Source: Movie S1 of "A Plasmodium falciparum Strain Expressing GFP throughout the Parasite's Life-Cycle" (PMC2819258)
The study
The authors insert a GFP cassette, driven by the parasite's EF1α promoter, into the Pf47 locus of P. falciparum 3D7. They compare the line (3D7HT-GFP) with its parent and examine it in human blood cells, hepatocytes and Anopheles stephensi mosquitoes.

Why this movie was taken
It is part of the imaging of mosquito stages. It shows a live ookinete (the stage that forms in the mosquito's blood meal) ex vivo. It was taken from the blood meal of an infected A. stephensi female 32 hours after feeding and resuspended in Matrigel. Green is GFP made by the parasite; no other marker is mentioned. Single panel, fluorescence microscopy. The caption says imaging lasted 10 minutes; the printed clock (h:min:s) reads 0 in the first usable frame and about 20 s in the last, so only a short part may be visible here. Scale bar 10 µm.

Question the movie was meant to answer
Can a single live ookinete be followed by its GFP signal, and what, if anything, happens to its position and shape over time?

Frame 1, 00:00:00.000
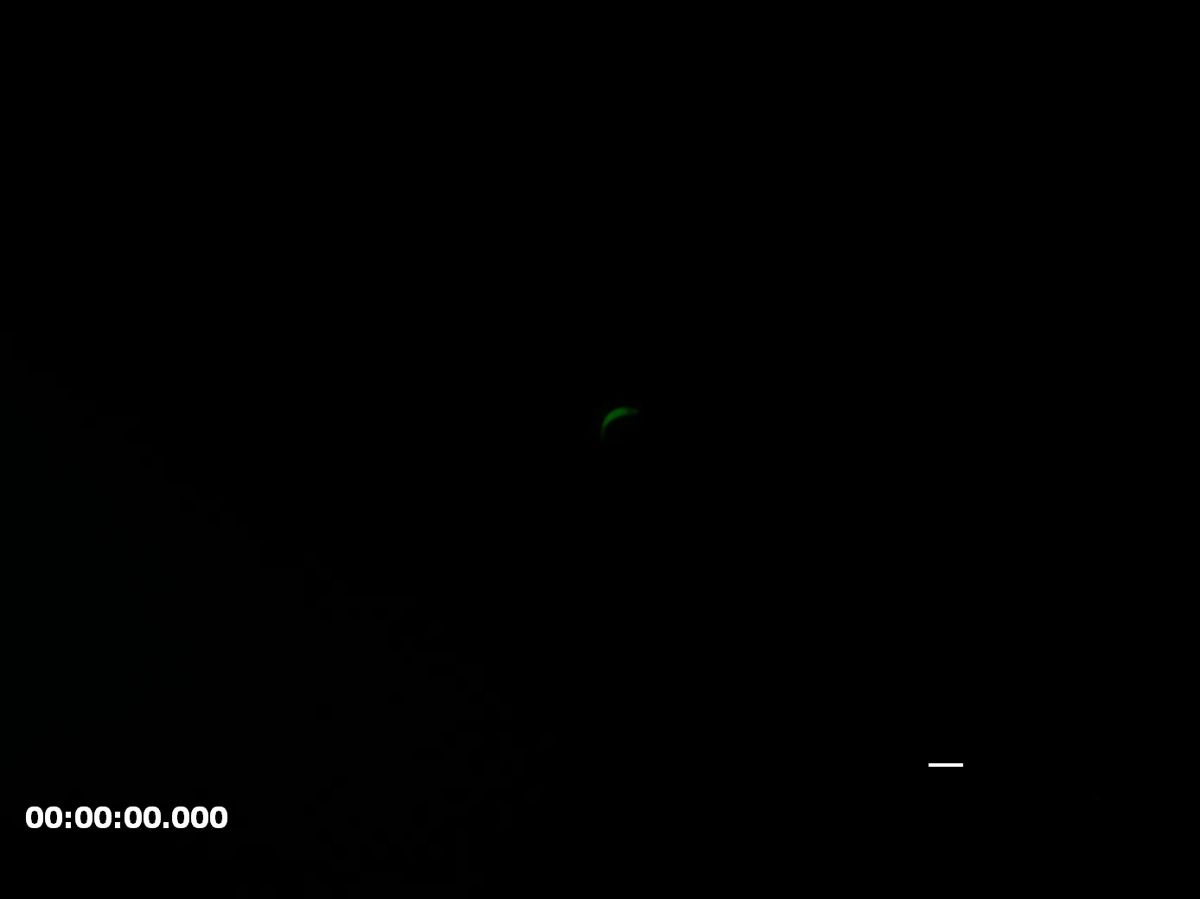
The cell is a *P. falciparum* ookinete, the motile stage that a fertilised zygote becomes in the mosquito's blood meal. Its job is to leave the blood and cross the midgut epithelium before settling as an oocyst. In *Plasmodium* ookinetes generally, a pellicle of flattened membrane sacs and microtubules holds the elongated shape. Micronemes at the apical end secrete adhesins such as CTRP, and an actin–myosin motor beneath the plasma membrane pulls these rearward, so the cell glides without cilia or a crawling front. Matrigel offers a matrix to grip, and *P. berghei* ookinetes in it typically glide at several micrometres per minute, often along a corkscrew path. The movie tests whether GFP made from the parasite's EF1α promoter lets one cell be followed, and whether that cell moves or bends.

At the start, the ookinete has already elongated: it is a slender, strongly curved crescent about 13 µm from tip to tip, as expected of a mature or nearly mature cell at 32 hours. GFP fills most of its length, so the promoter has been active and the protein is retained, consistent with an intact cell. The signal fades toward both ends, probably because they taper or leave focus. Which end is apical, and whether the cell is gliding, cannot be told from one frame.

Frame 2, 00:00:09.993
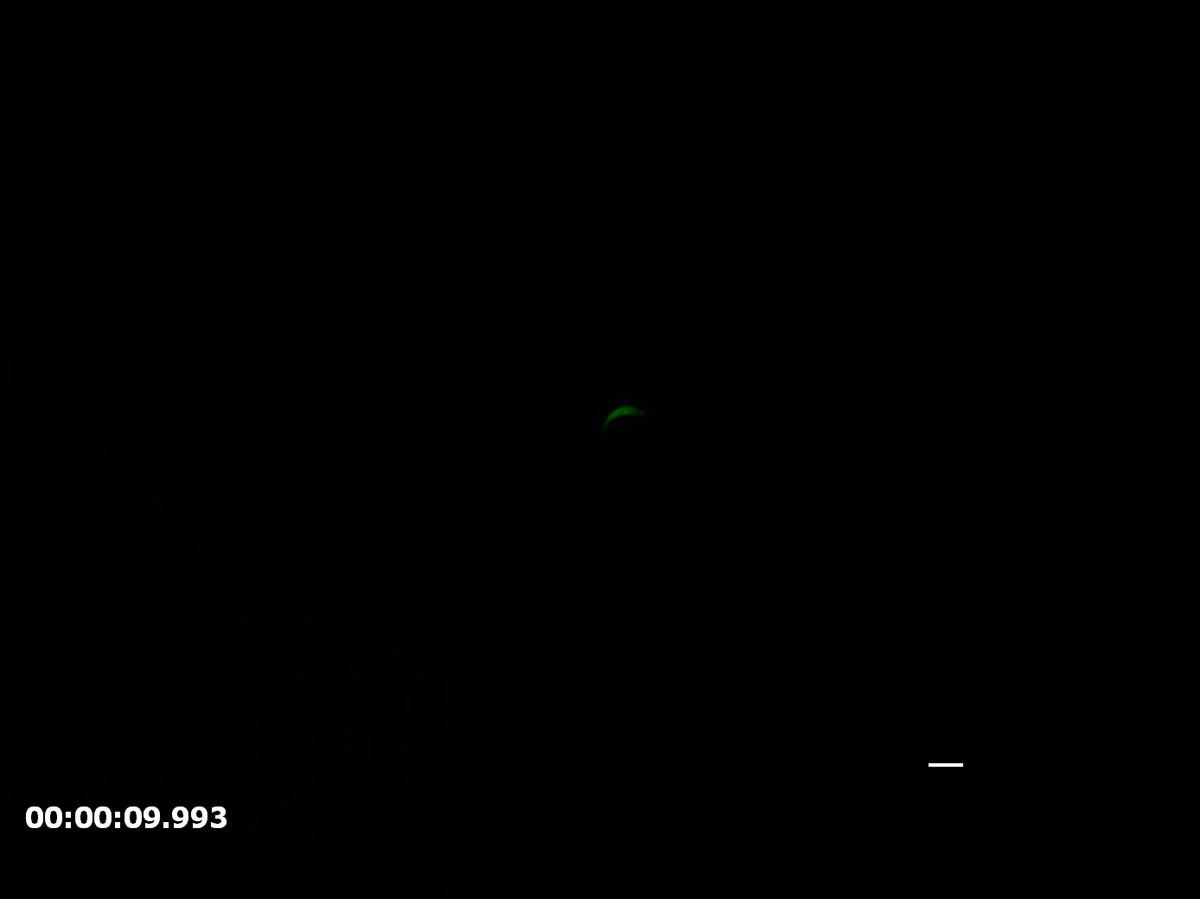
The ookinete has probably begun to advance along its own curve, as a gliding cell would. One end has moved forward by roughly 2 µm and now dips past the crest of the arc, the other end has drawn up behind it by a similar distance, and the brightest part of the body has shifted the same way. The crescent has kept about the same length and curvature and turned by only 12–13°, so the cell seems to be sliding and turning as a fairly stiff body, with no sign of bending or crawling.

The middle of the body travelled about 1.8 µm, or roughly 11 µm/min by the printed clock. That matches the 10.5 ± 2.3 µm/min measured for *P. berghei* ookinetes in Matrigel (PMC4286792), so it is an ordinary speed for a cell pulling adhesins rearward with its actin–myosin motor. If this is gliding, the leading end is probably apical. Spinning in place would not have carried the whole body forward, but one small step cannot exclude drift with rotation, or a tilt through focus, especially with no fixed landmark nearby. GFP remains inside the cell, so it still appears intact.

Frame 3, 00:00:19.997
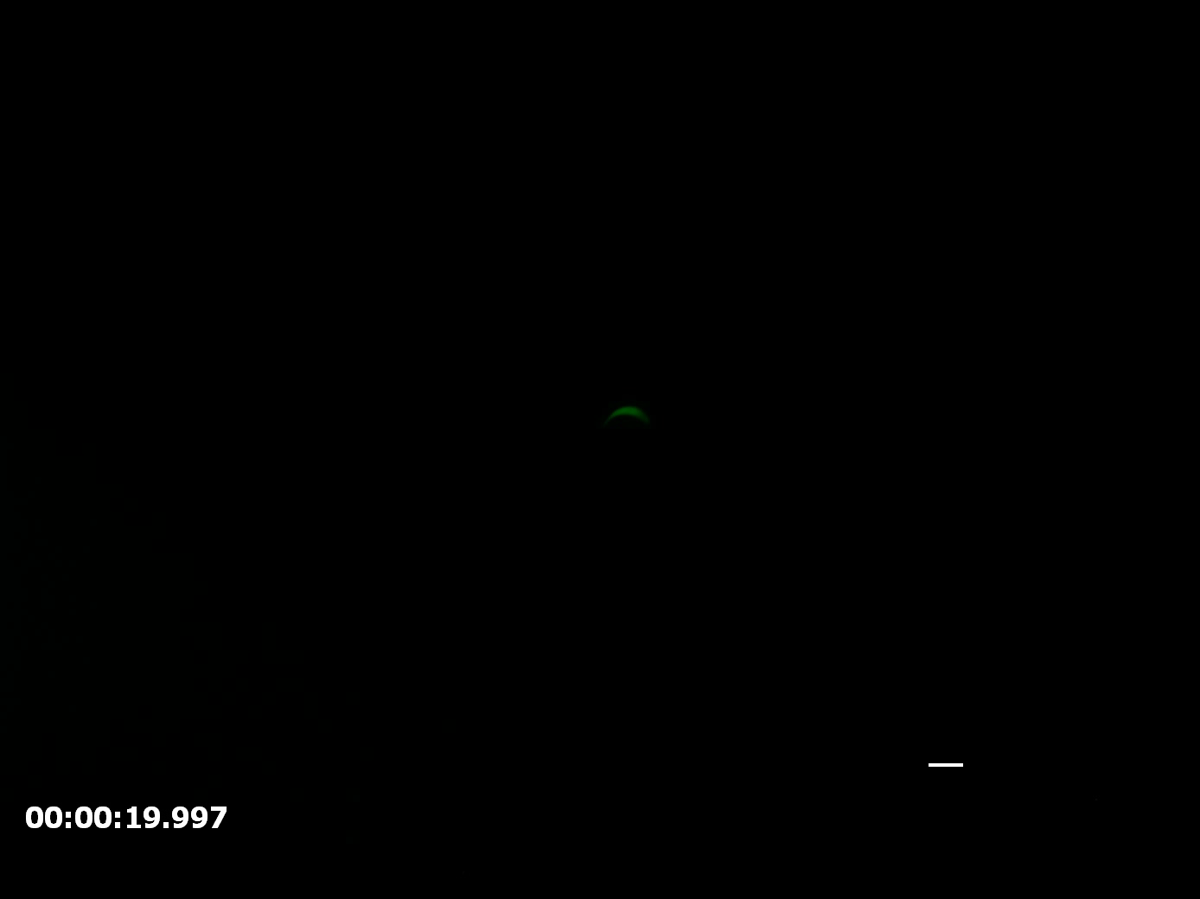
The ookinete keeps advancing the same way along its own curve, which strengthens the case for gliding. The leading end has moved a little over 2 µm further and now points down the far side of the arc, while the trailing end has drawn up behind it, so the crescent now sits almost symmetrically about its crest. Two successive steps in one direction, at about 11–12 µm/min by the printed clock, fit sustained rearward pulling of adhesins better than random jiggling.

Length and curvature stay similar, so the pellicle is probably holding the cell stiff; a rigid curved body driven along its axis would trace a circle, or a corkscrew in three dimensions. A single focal plane cannot tell these apart. Spinning about its own middle cannot explain the motion, because the middle has itself moved nearly 4 µm in 20 seconds while the body turned by about 30°. Being carried and turned by the surrounding medium remains possible without a landmark or an immobilised control.

GFP remains bright enough to follow this one cell, but these 20 seconds show only a short arc, with no sustained bending.

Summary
The ookinete must leave the blood meal and cross the mosquito midgut. In *Plasmodium* generally, an actin–myosin motor beneath the plasma membrane pulls secreted adhesins rearward against the surroundings, while the pellicle keeps the cell body stiff. GFP made from the EF1α promoter fills this cell and marks its outline, but shows neither motor nor adhesins.

At 0 s the ookinete was already an elongated crescent, about 13 µm from tip to tip. By 10 s one end had advanced about 2 µm past the crest of the arc and the other had drawn up behind. By 20 s the leading end had gone a little over 2 µm further, leaving the crescent nearly symmetrical about its crest. The body had turned by about 30° while its length and curvature changed little. The simplest reading is gliding along the cell's own curve at about 11–12 µm/min.

The notes cover these first 20 s, but the recording runs to 9 min 50 s, and the cell goes on circling in the same direction. It almost stops from about 50 s to 1 min 50 s (about 1 µm/min), restarts, and completes just over three laps of nearly the same loop. The laps shorten from about 4 min, pause included, to under 2 min, as it speeds up to about 20 µm/min between 6 and 9 min. It slows again in the last minute.

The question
Yes. One live ookinete can be followed by GFP for nearly 10 minutes, although its signal falls steadily to roughly half, most likely by bleaching. Its position changes continually but it goes nowhere: it circles one small area. Its shape changes little. The curve tightens somewhat during the pause and later relaxes, which could be slight flexing or tilt.

Gliding is now well supported. The cell stops and restarts, always goes the same way round, and its near standstill during the pause argues against steady drift of the medium. Proof that the motor drives it would still need an immobilised or actin-inhibited control.

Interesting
The cell's path has nearly the same radius as its body, matching closely in the first lap and about 1 µm wider later. A rigid crescent driven along its axis would turn this way, so cell shape may set the track. In *P. berghei*, ookinetes lacking the pellicle protein IMC1h lose both their twisted shape and their helical path (PMC4286792). Moderate confidence; longer 3D tracking of straighter and more curved cells would test it.

The path is an almost closed circle that stays in focus, not the advancing left-handed corkscrew of *P. berghei* in Matrigel (pitch about 13 µm, PMC4286792). *P. berghei* ookinetes circle on very soft gels and go straighter on stiffer ones (PMC8033522), so this cell may be in a soft or confined spot, perhaps against the glass. Low confidence from one cell; vary gel stiffness and track many cells in 3D, checking image orientation before scoring handedness.

The ookinete elongated and glides with a cassette in the *Pf47* locus. If the insertion abolishes Pf47, the protein is not essential for either. That fits earlier work in which a Pfs47-null line still infected *A. stephensi* (PMC13196767), while in *A. gambiae* Pfs47 protects ookinetes from mosquito immunity (PMC5519742). Moderate confidence; confirm Pf47 loss, then compare ookinete shape, speed and oocyst numbers with the 3D7 parent.

